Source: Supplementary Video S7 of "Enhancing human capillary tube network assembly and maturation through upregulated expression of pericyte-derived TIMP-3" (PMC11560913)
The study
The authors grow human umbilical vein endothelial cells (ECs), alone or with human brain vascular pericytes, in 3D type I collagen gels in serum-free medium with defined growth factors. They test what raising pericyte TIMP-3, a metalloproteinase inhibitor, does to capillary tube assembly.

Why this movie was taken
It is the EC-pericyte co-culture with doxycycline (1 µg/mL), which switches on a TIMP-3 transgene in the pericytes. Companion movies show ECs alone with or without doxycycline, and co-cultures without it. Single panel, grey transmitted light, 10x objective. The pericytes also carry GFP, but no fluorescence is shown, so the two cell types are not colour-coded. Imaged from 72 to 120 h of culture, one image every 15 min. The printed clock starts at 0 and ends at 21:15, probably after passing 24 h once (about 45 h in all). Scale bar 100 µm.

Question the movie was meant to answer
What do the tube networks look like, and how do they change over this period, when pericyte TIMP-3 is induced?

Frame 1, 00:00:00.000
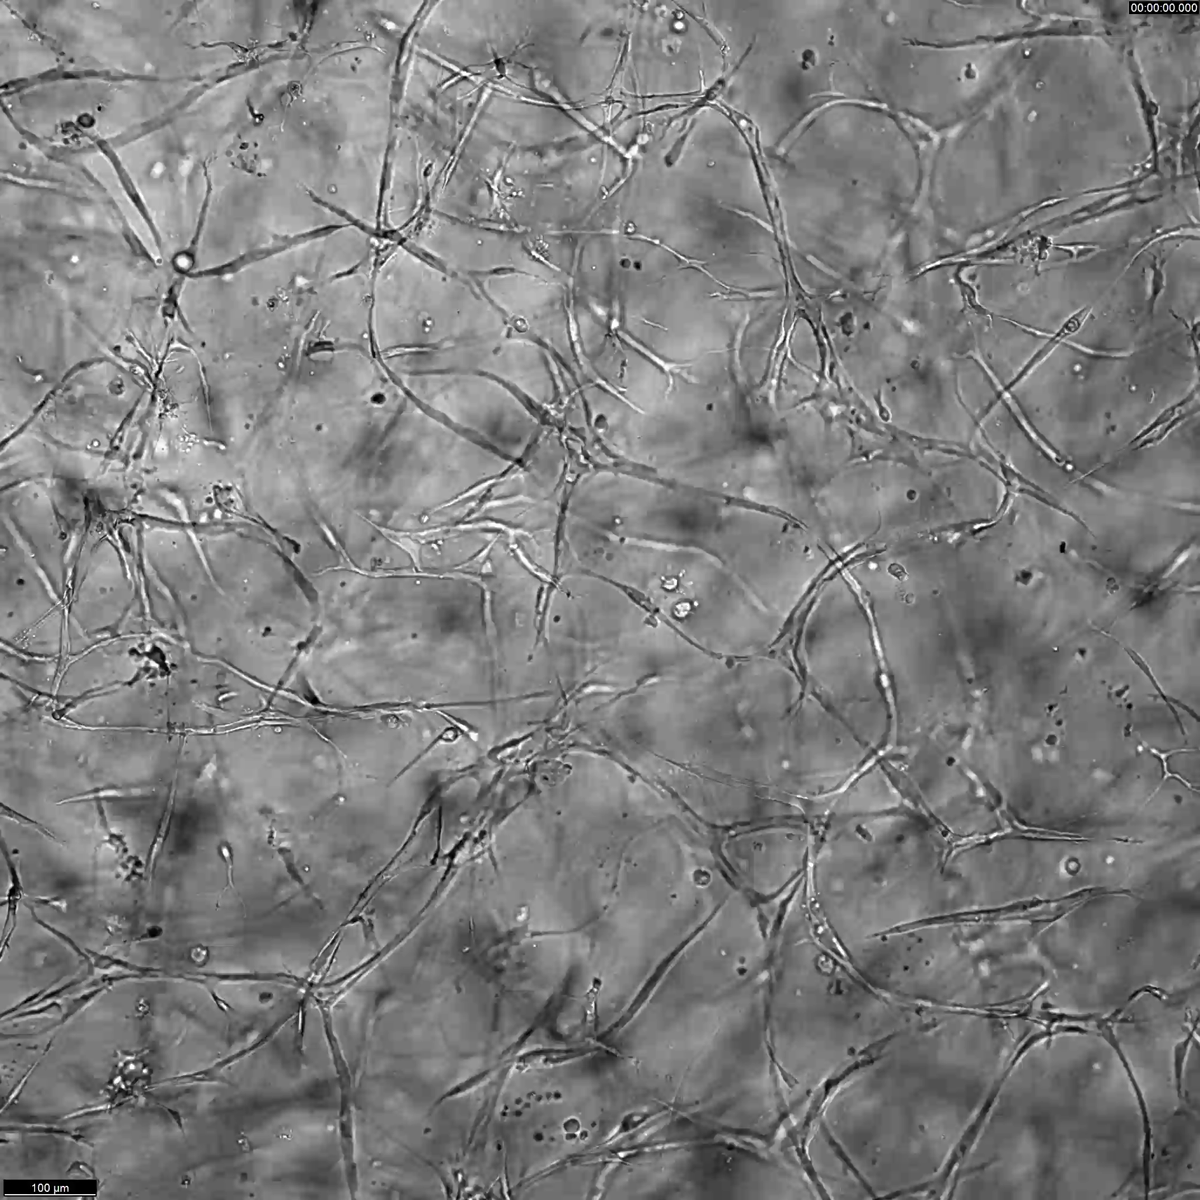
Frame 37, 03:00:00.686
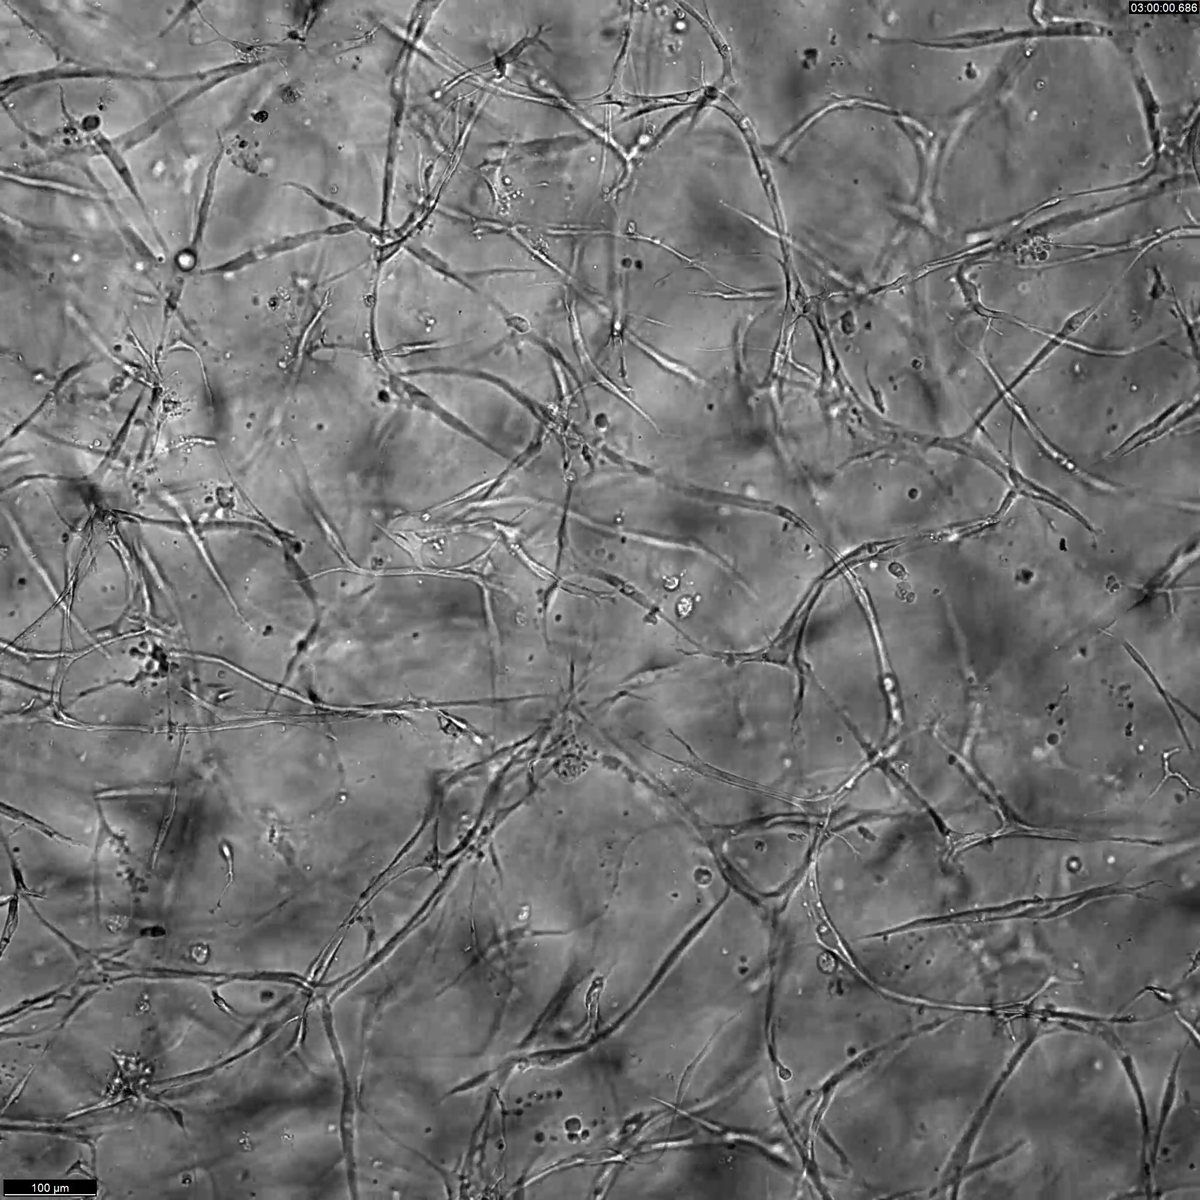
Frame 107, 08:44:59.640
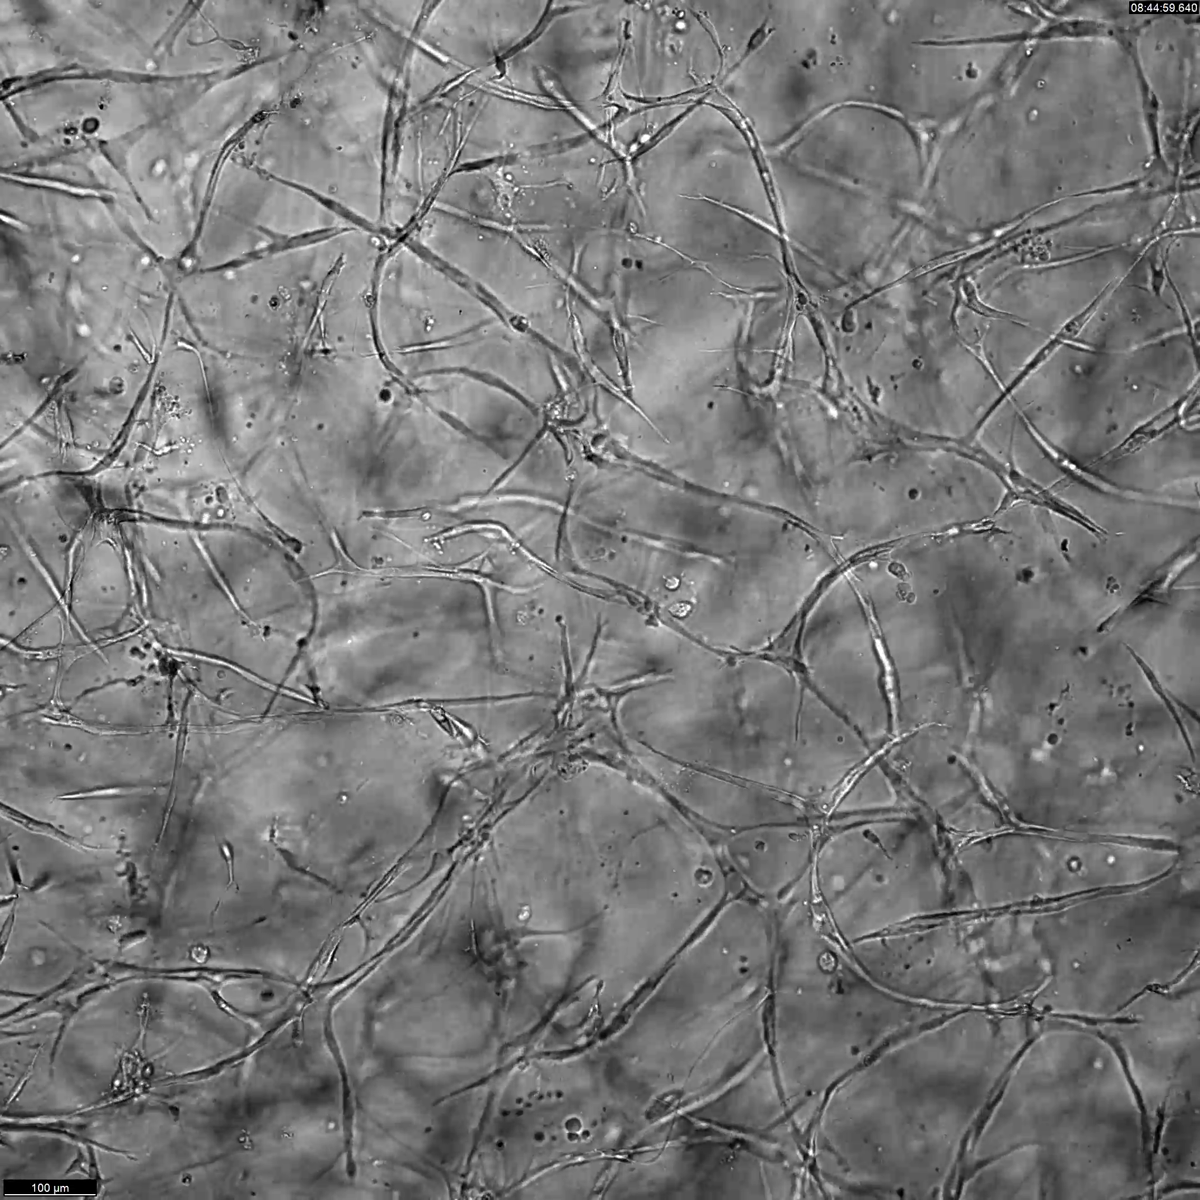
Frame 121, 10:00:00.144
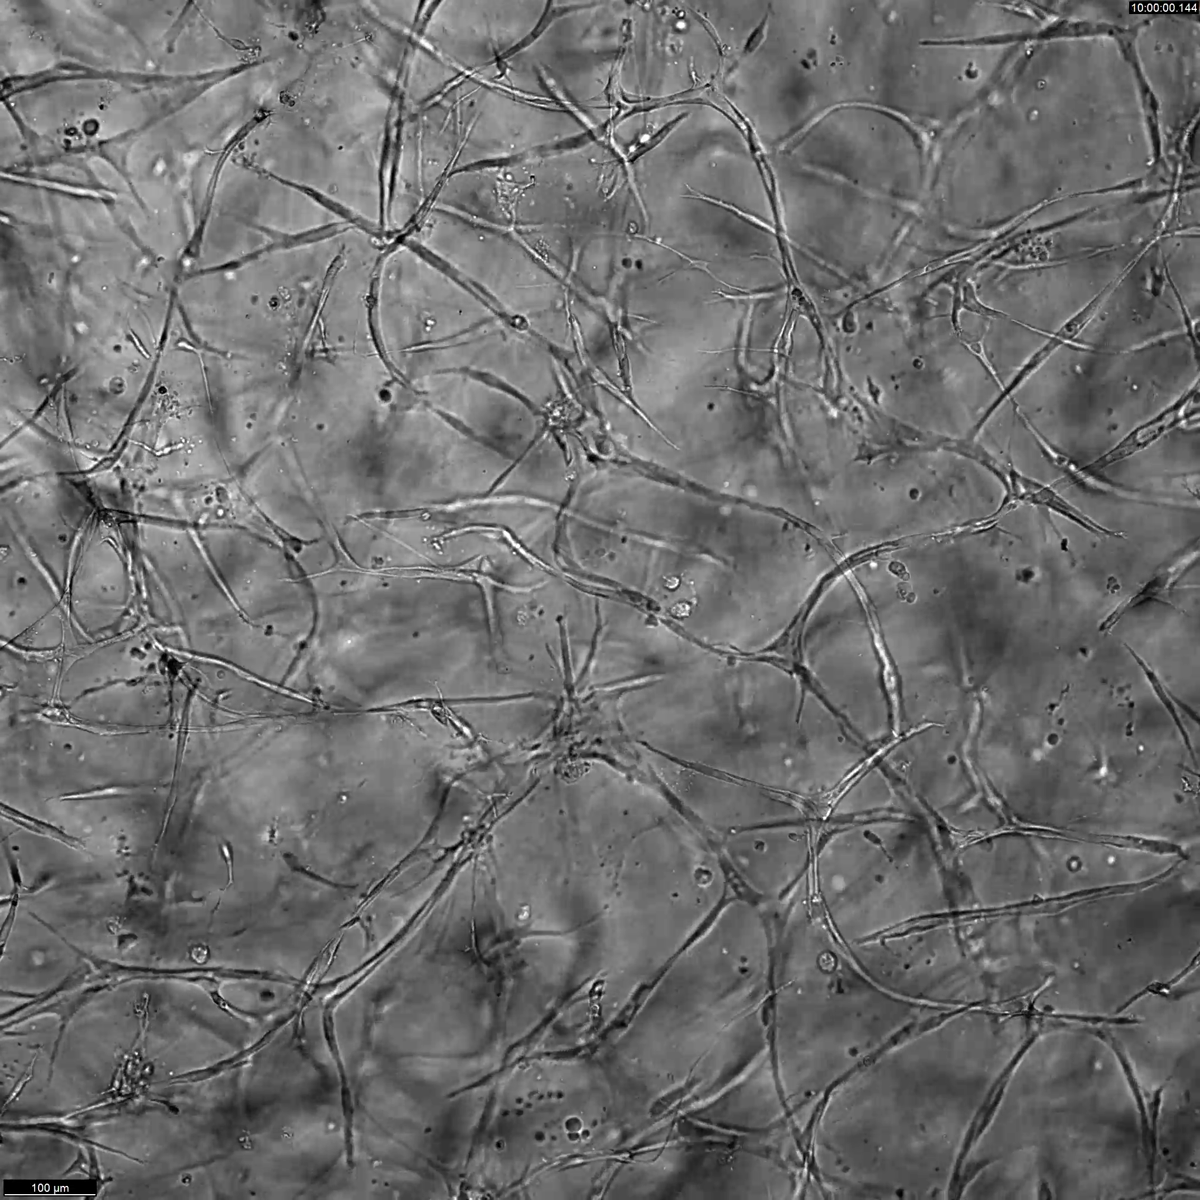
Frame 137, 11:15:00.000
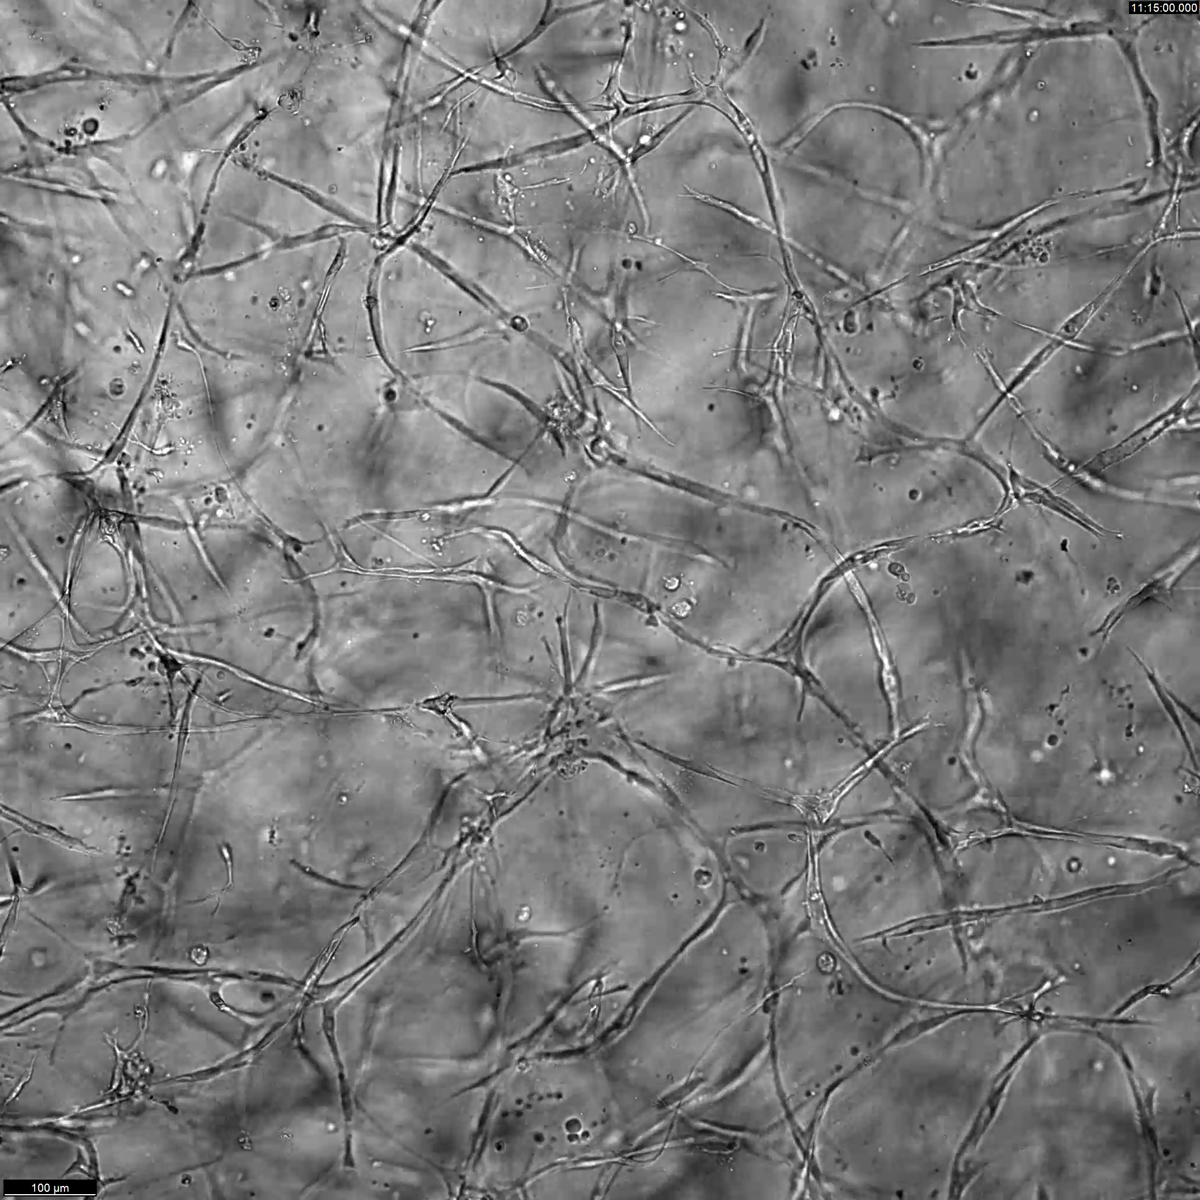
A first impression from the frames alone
Layout persistence is higher here than in three unlabelled companion movies, while individual links turn over continuously. From the summary measurement: about 54% of the starting in-focus network is still occupied at the end, against 20% expected by chance and 22-38% in three companions, and median cord width is about 12 µm at both ends. The frames show many tips and links replaced over this time. Inference: TIMP-3 induction may fix the tracks and junctions rather than freeze cells, for example by limiting new tunnel cutting so that cells keep reusing old routes. That would be a specific effect on where remodelling can happen, different from a general loss of motility. The companions' treatments are unlabelled and each is one field, so focus or density may explain it.

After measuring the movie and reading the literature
Pericyte TIMP-3 cultures keep their capillary layout
In 2 of 2 fields where pericytes were made to produce extra TIMP-3, the network of thin cords kept about a third of its layout beyond chance over 45 hours, against a tenth or less in 5 of 5 fields without it, mostly because cords stayed in place longer.

In 2 of 2 fields, endothelial cords grown with pericytes induced to overproduce TIMP-3 kept much of their layout for two days; 5 of 5 other fields did not. The cause was not tested, and general slowing could not be checked at matched cord contrast or by tip tracking.

The source text identifies the companions. The chance-corrected overlap between first and last images is 0.33 and 0.37 in the induced co-cultures, 0.10 and 0.04 in the uninduced ones, and 0.03-0.10 with ECs alone. The ranking survives changes of threshold and tolerance and density matching by tile, though single quadrants and tiles overlap. Static specks move 2-4 pixels and keep most contrast in all seven movies, but few could be refound. Detected length falls in V6 and V4, so cords leaving the focal plane may widen the gap.

The second half of the observation needs rewording. Links come and go, but slowly: about 70% of cord length stays continuously covered for 23 h, against 14-25% in the other five fields. Denser induced fields flatter this figure; normalising hourly loss by chance leaves a large gap. The kept layout is therefore mostly cords that never left.

The first reader proposed that tracks are fixed while cells stay free to move. The data lean towards broader slowing. Where a cord is present at both times, its texture changes less in 15 min (correlation 0.95-0.96 against 0.78-0.83), although contrast could contribute. Path reuse gave mixed results. With distance-matched controls both induced fields stand out. With nearby controls V8 (3.91) matches the EC-only V4 (3.93), and return probability is not raised. Visual checks found refilled gaps and also false returns, where a cord dimmed or shifted. Confinement to old tunnels is compatible with this, not demonstrated.

The authors argue that pericyte TIMP-3 blocks membrane MMPs, protects basement membrane and diminishes further morphogenesis; slower turnover would follow, but that link is inference. Thin cords also have better-defined centrelines than wide tubes, which contributes. Doxycycline alone is unlikely given the transgene-free control, where persistence was not measured.

The paper plots endpoint width, length, branching and recruitment. I did not open Figs 1, 2, 5 and 6. The nearest opened paper is the source itself, which already claims stabilisation; new here is the time-resolved measure. Transgene-free pericytes with doxycycline, labelled nuclei and several independent gels would separate slowing from track confinement.

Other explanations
1. Fixed tracks with motile cells and preferential path reuse (first reader), about 0.15 as the dominant cause. FOR: with distance-matched controls, vacated sites are refilled 4.9-6.7 times as often as virgin sites, against 1.5-3.2 in the other five; one tip near (582,216) retracts by frame 182-206 and has re-extended by frame 338. AGAINST: with nearby controls the ratios overlap (V7 6.3, V8 3.91; others 1.9-3.93, V4 highest); the return probability is not raised (0.20, 0.17; others 0.11-0.23); entry into nearby untouched gel in V3 (0.037) is below V8 (0.044). Of the five largest candidate returns viewed, about two looked like true gaps refilled (rows 3 and 5); others include dimming or sideways shift. Texture on cords also changes less.
2. Geometry: thin cords (paper: 8 µm induced, 23 uninduced, about 36 ECs only) have one stable centreline; wide tubes have wandering walls. Probable contributor: the gap narrows but persists at 21 µm tolerance.
3. Density: insufficient by tile matching.
4. Drift or focus: drift unlikely; loss of cords from the plane in V6 and V4 may contribute.
5. Direct doxycycline effect (itself an MMP inhibitor, established knowledge): unlikely; transgene-free pericyte co-cultures show no width or length response (Suppl. Fig. 2) and ECs only show no width response. Persistence in those transgene-free co-cultures was not available, and the text does not say which of V1-V4 had doxycycline.
6. Earlier maturation before 72 h, leaving a quieter network: not excluded.

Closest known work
Nearest opened: PMC11560913 (the source). Same cultures and the same idea that pericyte TIMP-3 stabilises tubes; only endpoint measures in what I read. Left as new: layout persistence and cord survival over time, in 2 induced against 5 other fields.
PMC9441561 (opened in passages): review stating that MT1-MMP cuts vascular guidance tunnels, that ECs and tube networks can then migrate and remodel without MT1-MMP, and that pericytes move along tubes inside tunnels. Basis for track reuse; in the passages read, no layout persistence under TIMP-3 induction.
Saunders et al. 2006 (not opened; a guessed id was unavailable): known here only through the source text; with Stratman 2009a, cited for loss of pericyte TIMP-3 giving wide, destabilised, regression-prone tubes, the converse result.
PMC11219904 and PMC11767722 (abstract openings only): pericyte versus smooth-muscle recruitment; long time-lapse of HUVEC networks.
No title or abstract opening returned by my searches reports cord lifetime under TIMP-3.

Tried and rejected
Triplicated frames handled by using one copy per time point. Drift, density and threshold choice tested and found insufficient; out-of-plane loss not fully excluded. Path reuse: distance-matched test favoured it (4.9-6.7 vs 1.5-3.2), local controls overlapped, so specific reuse is not claimed. Contrast-matched texture correlation failed, no qualifying pixels. Not done: tip speeds, cell identity, the GFP overlay movies (V9, V10), the earlier-time movies, Figs 1, 2, 5, 6.

